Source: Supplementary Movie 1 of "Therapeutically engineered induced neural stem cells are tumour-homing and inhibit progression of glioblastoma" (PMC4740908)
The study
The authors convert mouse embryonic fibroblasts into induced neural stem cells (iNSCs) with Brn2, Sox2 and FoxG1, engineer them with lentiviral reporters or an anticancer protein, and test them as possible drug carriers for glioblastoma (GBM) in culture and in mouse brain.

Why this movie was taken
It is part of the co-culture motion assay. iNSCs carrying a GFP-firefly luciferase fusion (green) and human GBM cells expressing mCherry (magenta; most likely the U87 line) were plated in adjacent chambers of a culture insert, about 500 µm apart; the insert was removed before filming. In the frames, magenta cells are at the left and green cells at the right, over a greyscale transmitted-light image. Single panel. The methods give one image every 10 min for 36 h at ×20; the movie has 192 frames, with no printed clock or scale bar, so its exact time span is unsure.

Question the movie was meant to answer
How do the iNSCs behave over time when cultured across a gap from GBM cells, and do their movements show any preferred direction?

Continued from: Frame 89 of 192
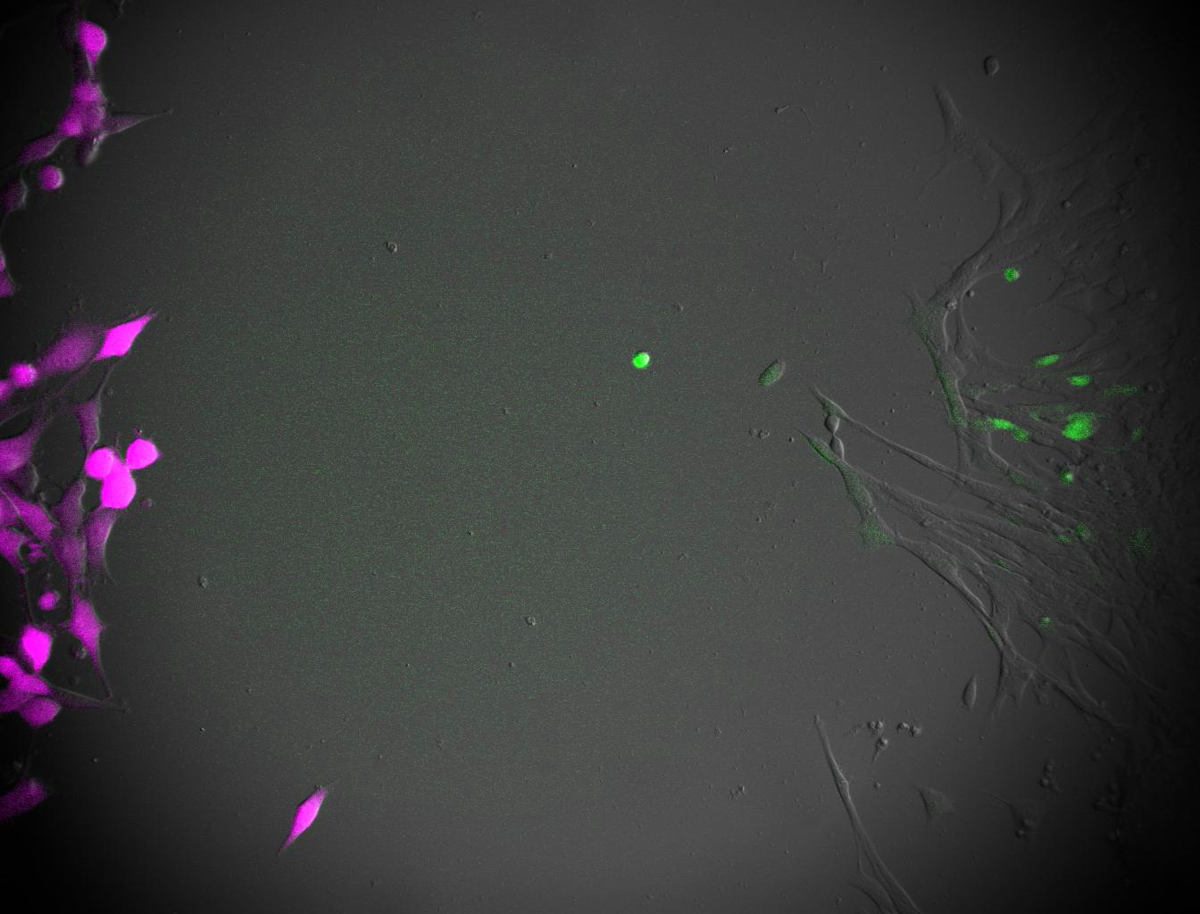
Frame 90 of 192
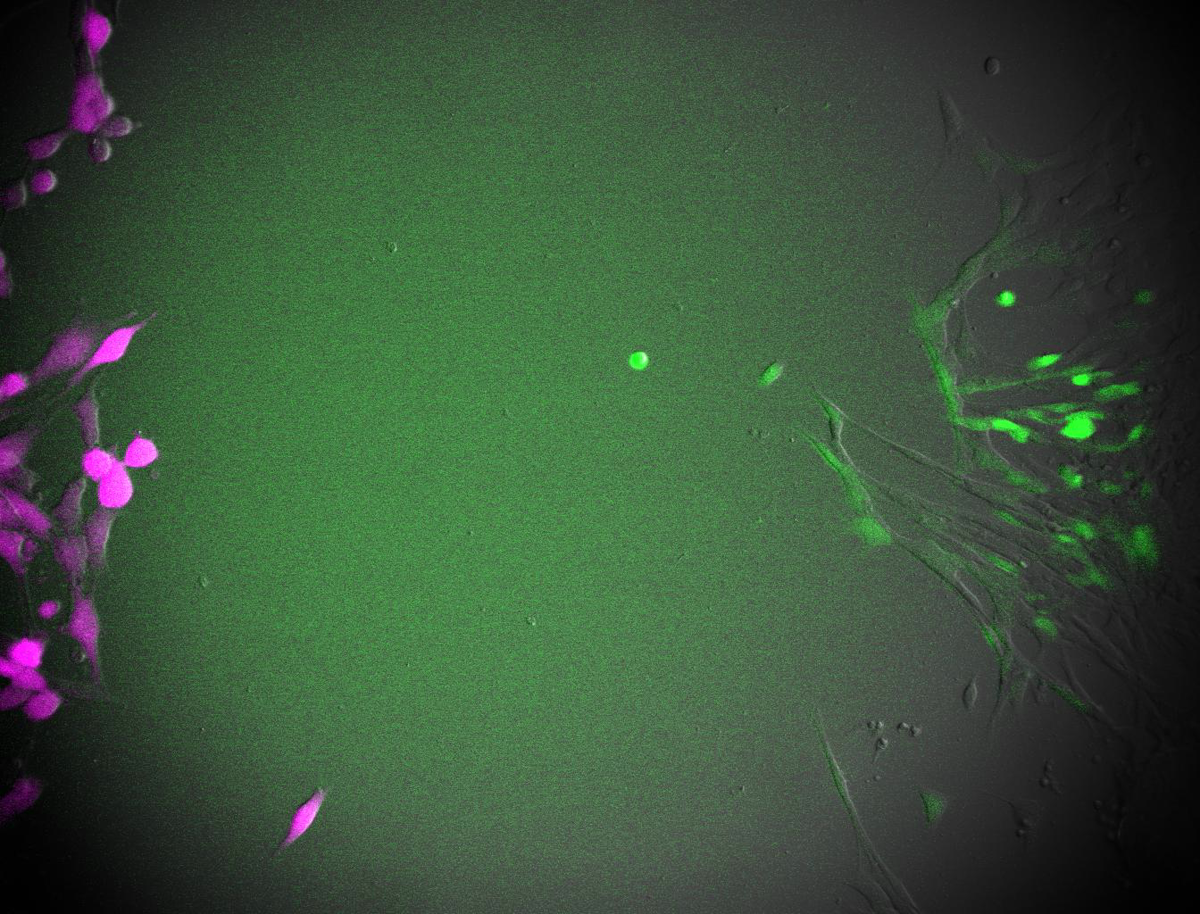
The iNSC front holds its position over this single step, but more of its cells prove to carry GFP-luciferase. The reporter now registers along the bowed border, in the wedge-shaped cell below the leading tip and in an isolated triangular cell farther along. The empty gap brightens too, so this is better detection and not induction by the tumour. Several slender cells still lack clear signal, so their identity stays open. The two small beads behind the tip flatten back into a bridging arm, which respreading daughters or a relaxing arm could both explain. The leading spindle and the stray round cell barely move. One rounded GFP-positive cell inside the sheet shifts along the edge, not toward the GBM cells, and is probably loosely attached.

The GBM cells mainly change grip. A small upper cell gives up its long process and rounds beside a small neighbour; the two were already separate, so this is rapid adhesion release and not division. A colony cell narrows while keeping its tip anchored, the three-cell cluster stays rounded, and the lone cell pauses. Attraction gains no support.

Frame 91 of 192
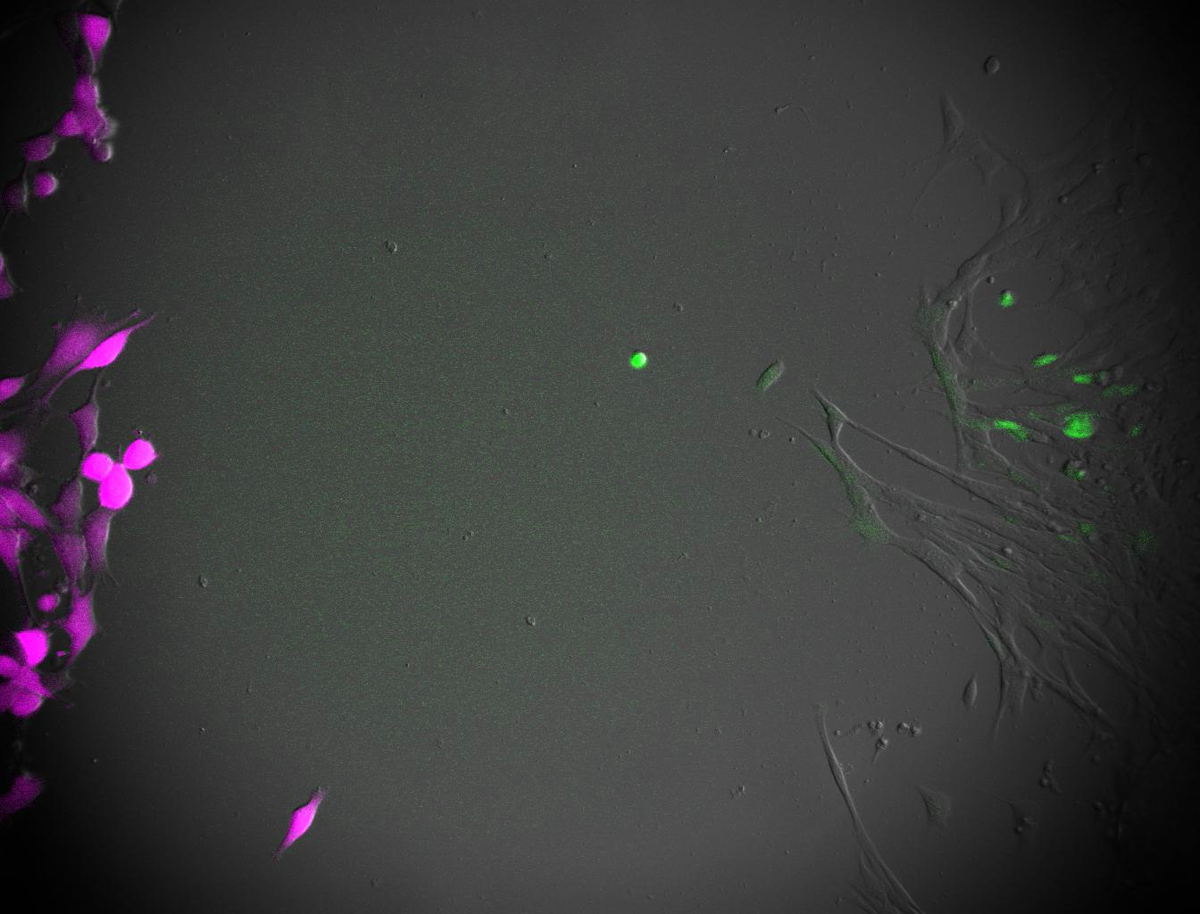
The iNSC front holds its ground over this step, while the GBM cells keep reworking their attachments. The leading tip, bowed border and leading spindle stay essentially in place. A fine process beside the tip seems to reach a little farther into the gap, though the earlier haze may have hidden its end. Such a probe would test the substrate without carrying its cell body forward. GFP-luciferase fades across the sheet together with the empty gap, so the cells have not lost the reporter.

Among the GBM cells, a lower colony cell pulls in its trailing process, probably by releasing an adhesion under actomyosin tension, and rounded cells beneath it pack together and partly flatten. An upper colony cell broadens behind its still-anchored tip. The two small rounded cells beside the uppermost group are drawn closer against it, as expected once both have let go of the substrate. The three-cell cluster stays rounded and the lone cell barely moves. Neither population shows directed travel here.

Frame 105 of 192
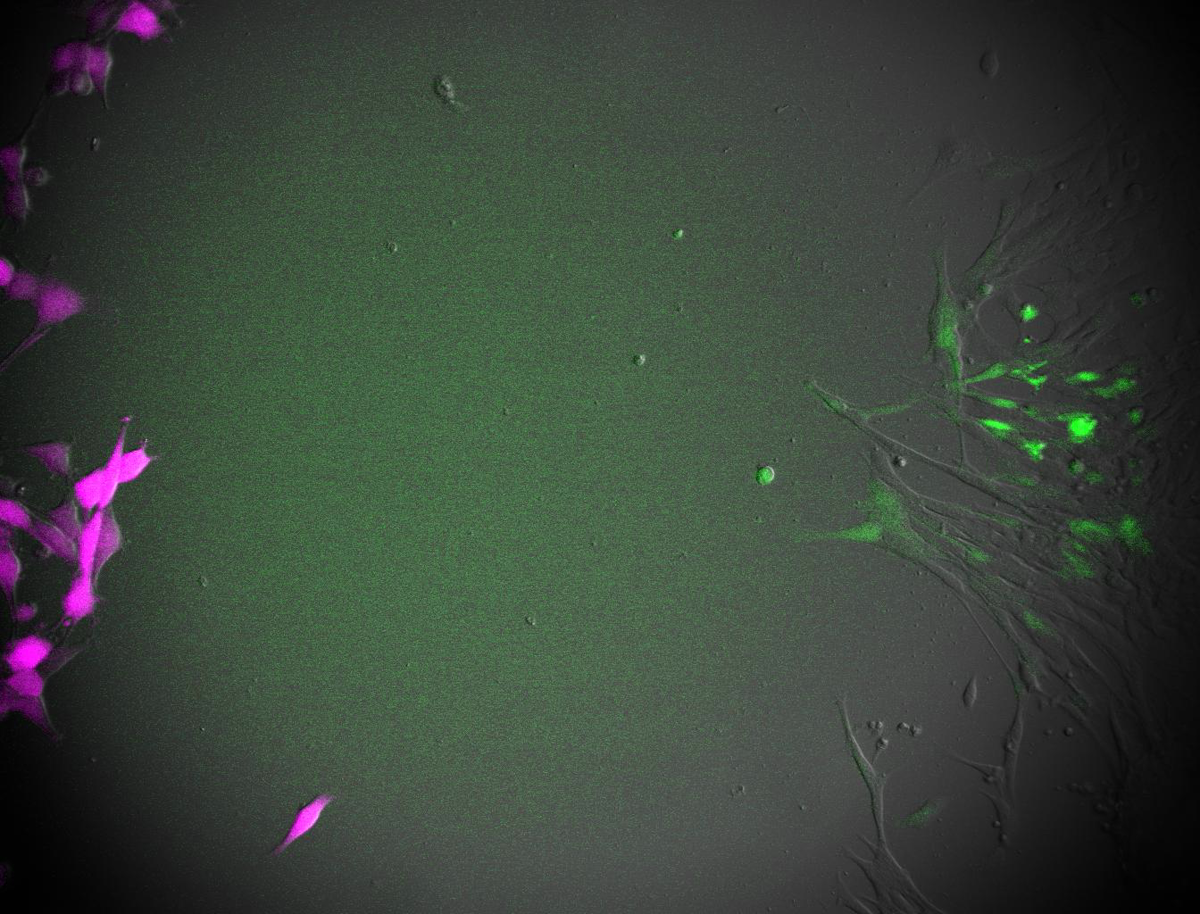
Cell turnover again accompanies edge remodelling. In the three-cell GBM cluster, the lower cell becomes nearly spherical and is then replaced by two smaller adjoining bodies, probably a division. The cluster then quickly respreads into interlocking spindles, restoring adhesion. Above it, the paired cells withdraw from the gap, and the lone GBM cell nearly stalls.

The iNSCs gain little ground. The bridge between the leading tip and the wedge-shaped cell parts early. The wedge-shaped cell withdraws its fine process, broadens, then rebuilds a gapward one no farther forward, consistent with repeated actin-driven probing. The leading tip stays put. The leading spindle rounds up and moves along the front, probably having loosened its adhesions, and not toward the tumour.

The stray GFP-positive cell abruptly becomes a small remnant and nearly loses its signal even as the background brightens. Death with cytoplasmic leakage, or detachment, is likely. A tiny GFP-positive body drifts out from the iNSC front into mid-gap, and unlabelled floating material travels similarly, so this is probably passive. Attraction gains no support.

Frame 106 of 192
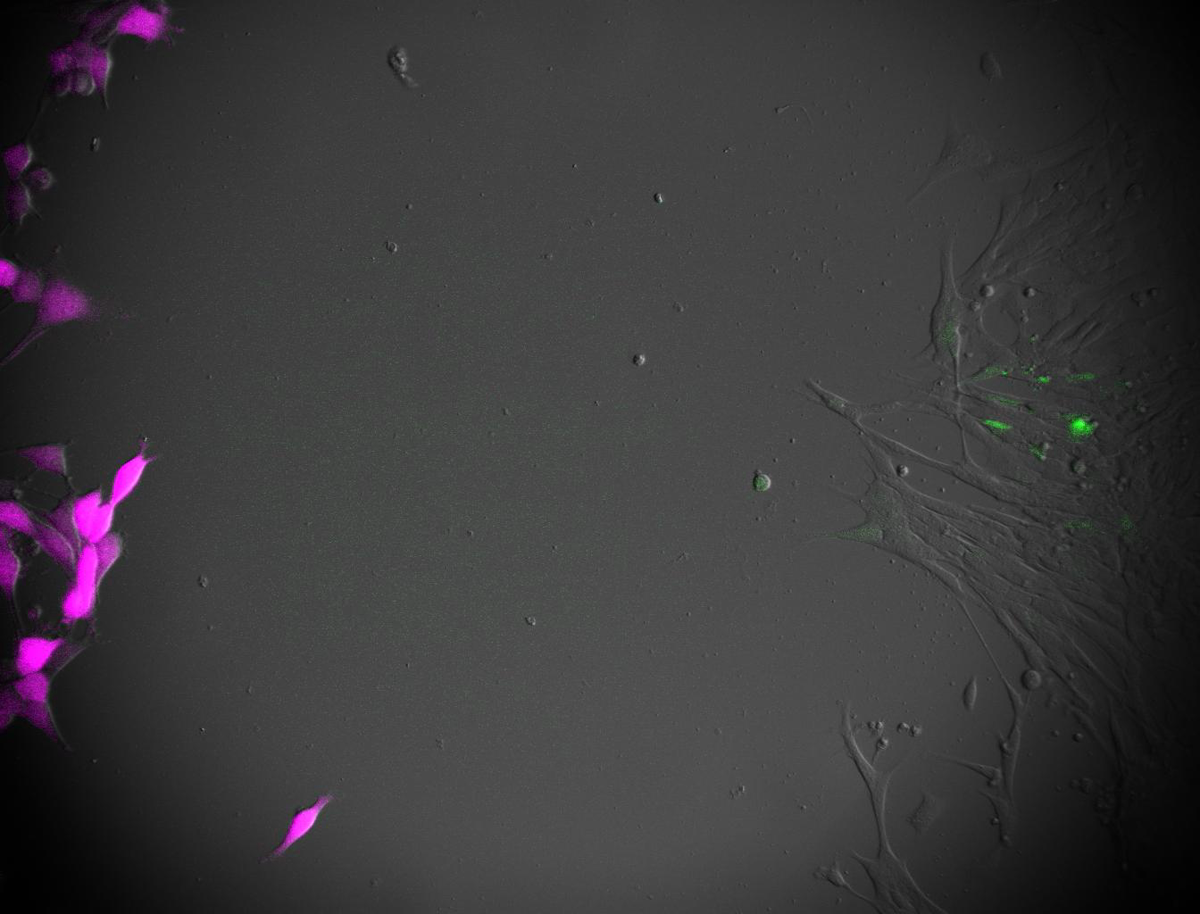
The GBM cluster that had just respread is already rearranging, as its crossed spindles pull apart. The upright cell withdraws its long upper process and becomes compact. Its neighbour, which was wedge-shaped, keeps its far tip almost fixed while its body narrows into a spindle. Adhesion release and actomyosin shortening in one cell, with the other still anchored, would explain this without net travel. Higher up, a GBM cell body resolves into two lobes, either division or two abutting cells separating. The lone cell stays put.

Among the iNSCs, a spindle-shaped cell on the lower front rounds into a sphere, either preparing to divide or loosening its grip. The wedge-shaped cell's long gapward process seems to shorten, though dim GFP may hide its end. The leading tip holds, and the rounded former leading spindle barely shifts. GFP falls with the background, so reporter loss is not shown.

The tiny GFP-positive body and an unlabelled floater move in roughly the same direction, supporting passive drift. Attraction gains no support.

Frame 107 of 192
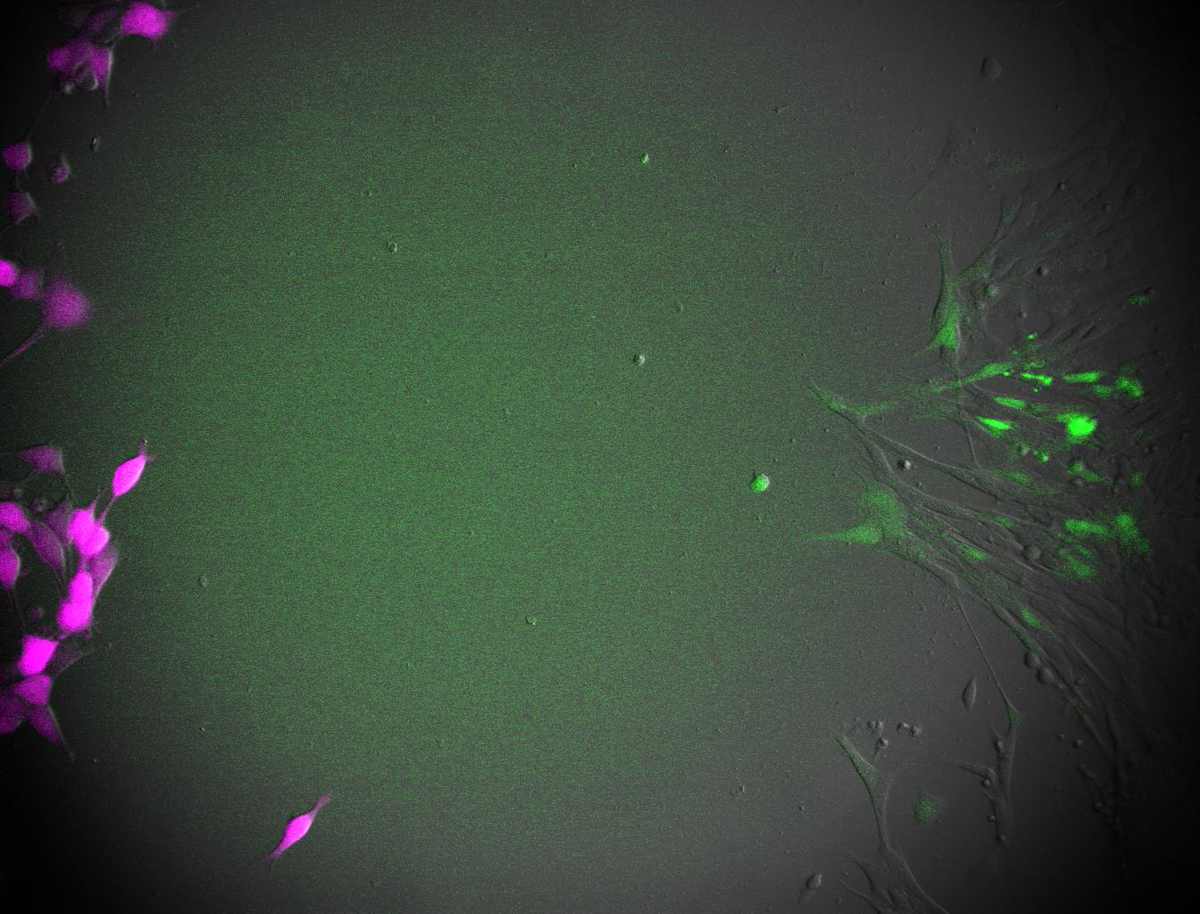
Division probably adds another cell to the iNSC front. The edge cell that had just rounded into a sphere is replaced by two smaller, touching round bodies, as expected when a mitotic cell cleaves. This favours division over the loosened grip I had left open, though a single step cannot trace both daughters. Proliferation would add cells at the front without any attraction.

The leading tip and the rounded former leading spindle hold their ground. GFP-luciferase registers again in many iNSCs as the empty gap brightens, so this is not induction. It also shows the wedge-shaped cell's gapward process still extended, so its shortening last frame was probably only dim signal.

In the GBM cluster, the two rearranging cells separate further: their broad contact thins to a strand as both bodies become compact, suggesting contraction against a remaining attachment. Higher up, a small, weakly mCherry-positive body moves away from its neighbours, probably a loosely attached cell. The lone cell's body shifts slightly backward between nearly fixed ends, so it is not advancing.

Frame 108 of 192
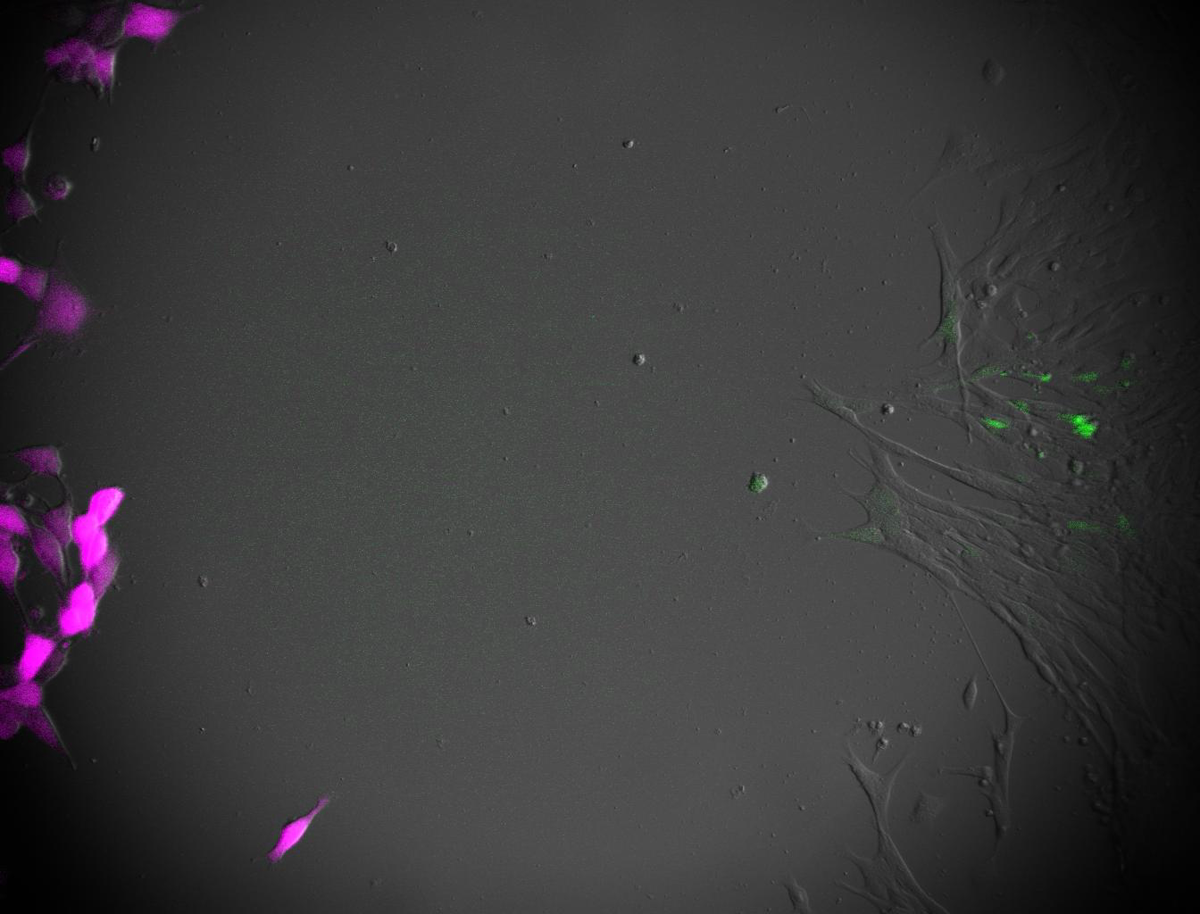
The GBM cells that were pulling apart now come back together, so their separation was not the start of dispersal. The upper cell gives up its far tip and draws back along the connecting strand until it lies against its neighbour. Release of the outer adhesion, followed by actomyosin contraction against the still-attached contact, would explain such a quick recoil. The two compact bodies below also merge into one outline, probably by overlapping. The lone GBM cell again gains no ground.

Among the iNSCs, the two rounded presumed daughters are no longer distinct, and flat, elongated outlines occupy that part of the edge. Respreading after division would fit, although loss of loosely attached cells is possible. The leading tip noses slightly gapward, and the wedge-shaped cell shows at least two fine processes with a concave edge between them; earlier haze may have hidden one. A lower branched cell draws in its gapward arm slightly. GFP falls with the background, so reporter loss is not shown. These small, opposing movements still do not indicate attraction.

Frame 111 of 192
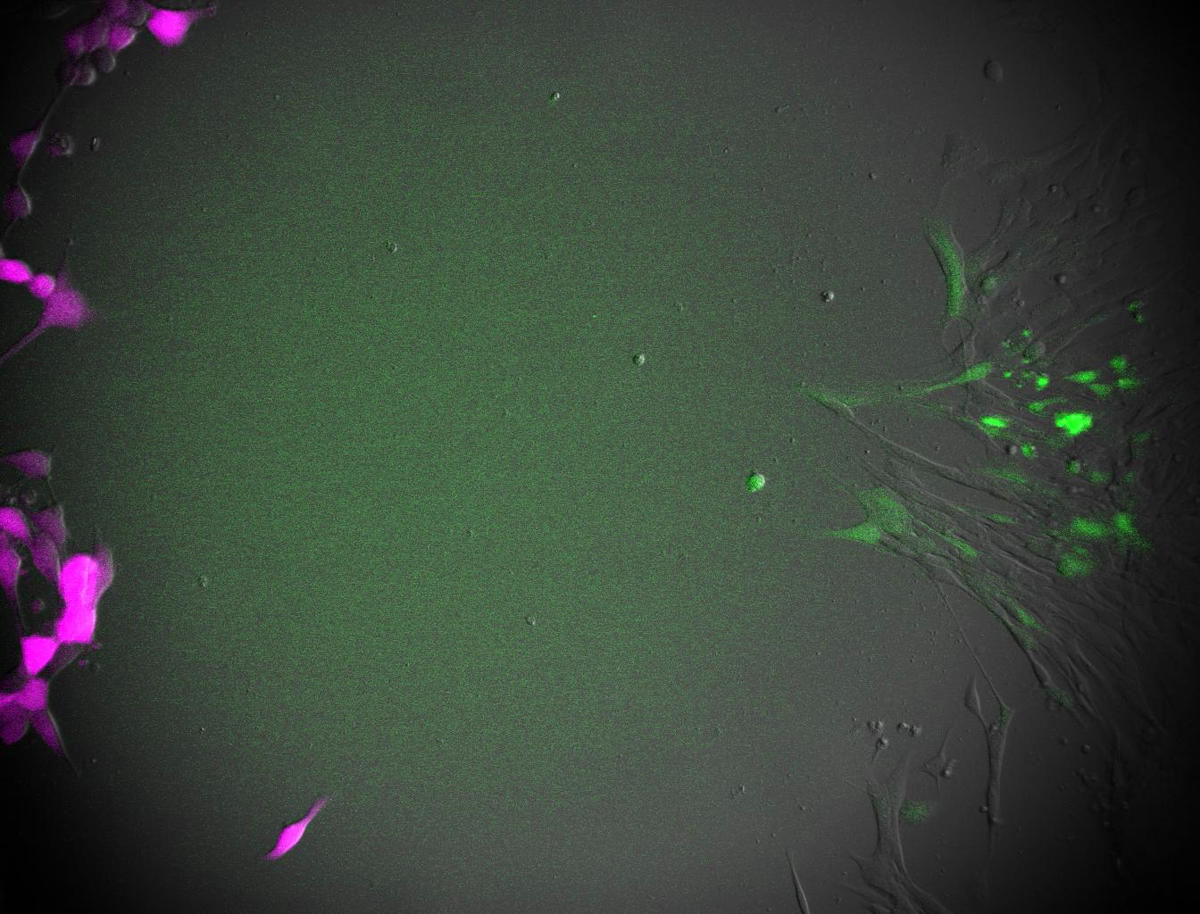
The GBM cells at the colony edge pack together rather than disperse. The bright upper pair, which had recoiled against each other, drops onto the cell below within the first step, and the resulting compact mass then holds. Loss of the remaining outer adhesion, with contraction against shared contacts, would explain the quick collapse and later stability. Higher up, one cell rounds and several small, weakly mCherry-positive bodies cluster below the uppermost group, by detachment or possibly division. The lone cell still gains no ground.

Among the iNSCs, the branched cell shortens into a curved spindle as its lower connection thins. A slender GFP-positive cell now spans from within the sheet to the leading tip, probably having extended along it, but the tip itself does not advance. Below, another branched cell withdraws its gapward arm, while a nearby spindle sends a process back toward its neighbour. The rounded former leading spindle stays put. Stronger GFP accompanies a brighter empty gap, so it is not induction. Attraction gains no support.

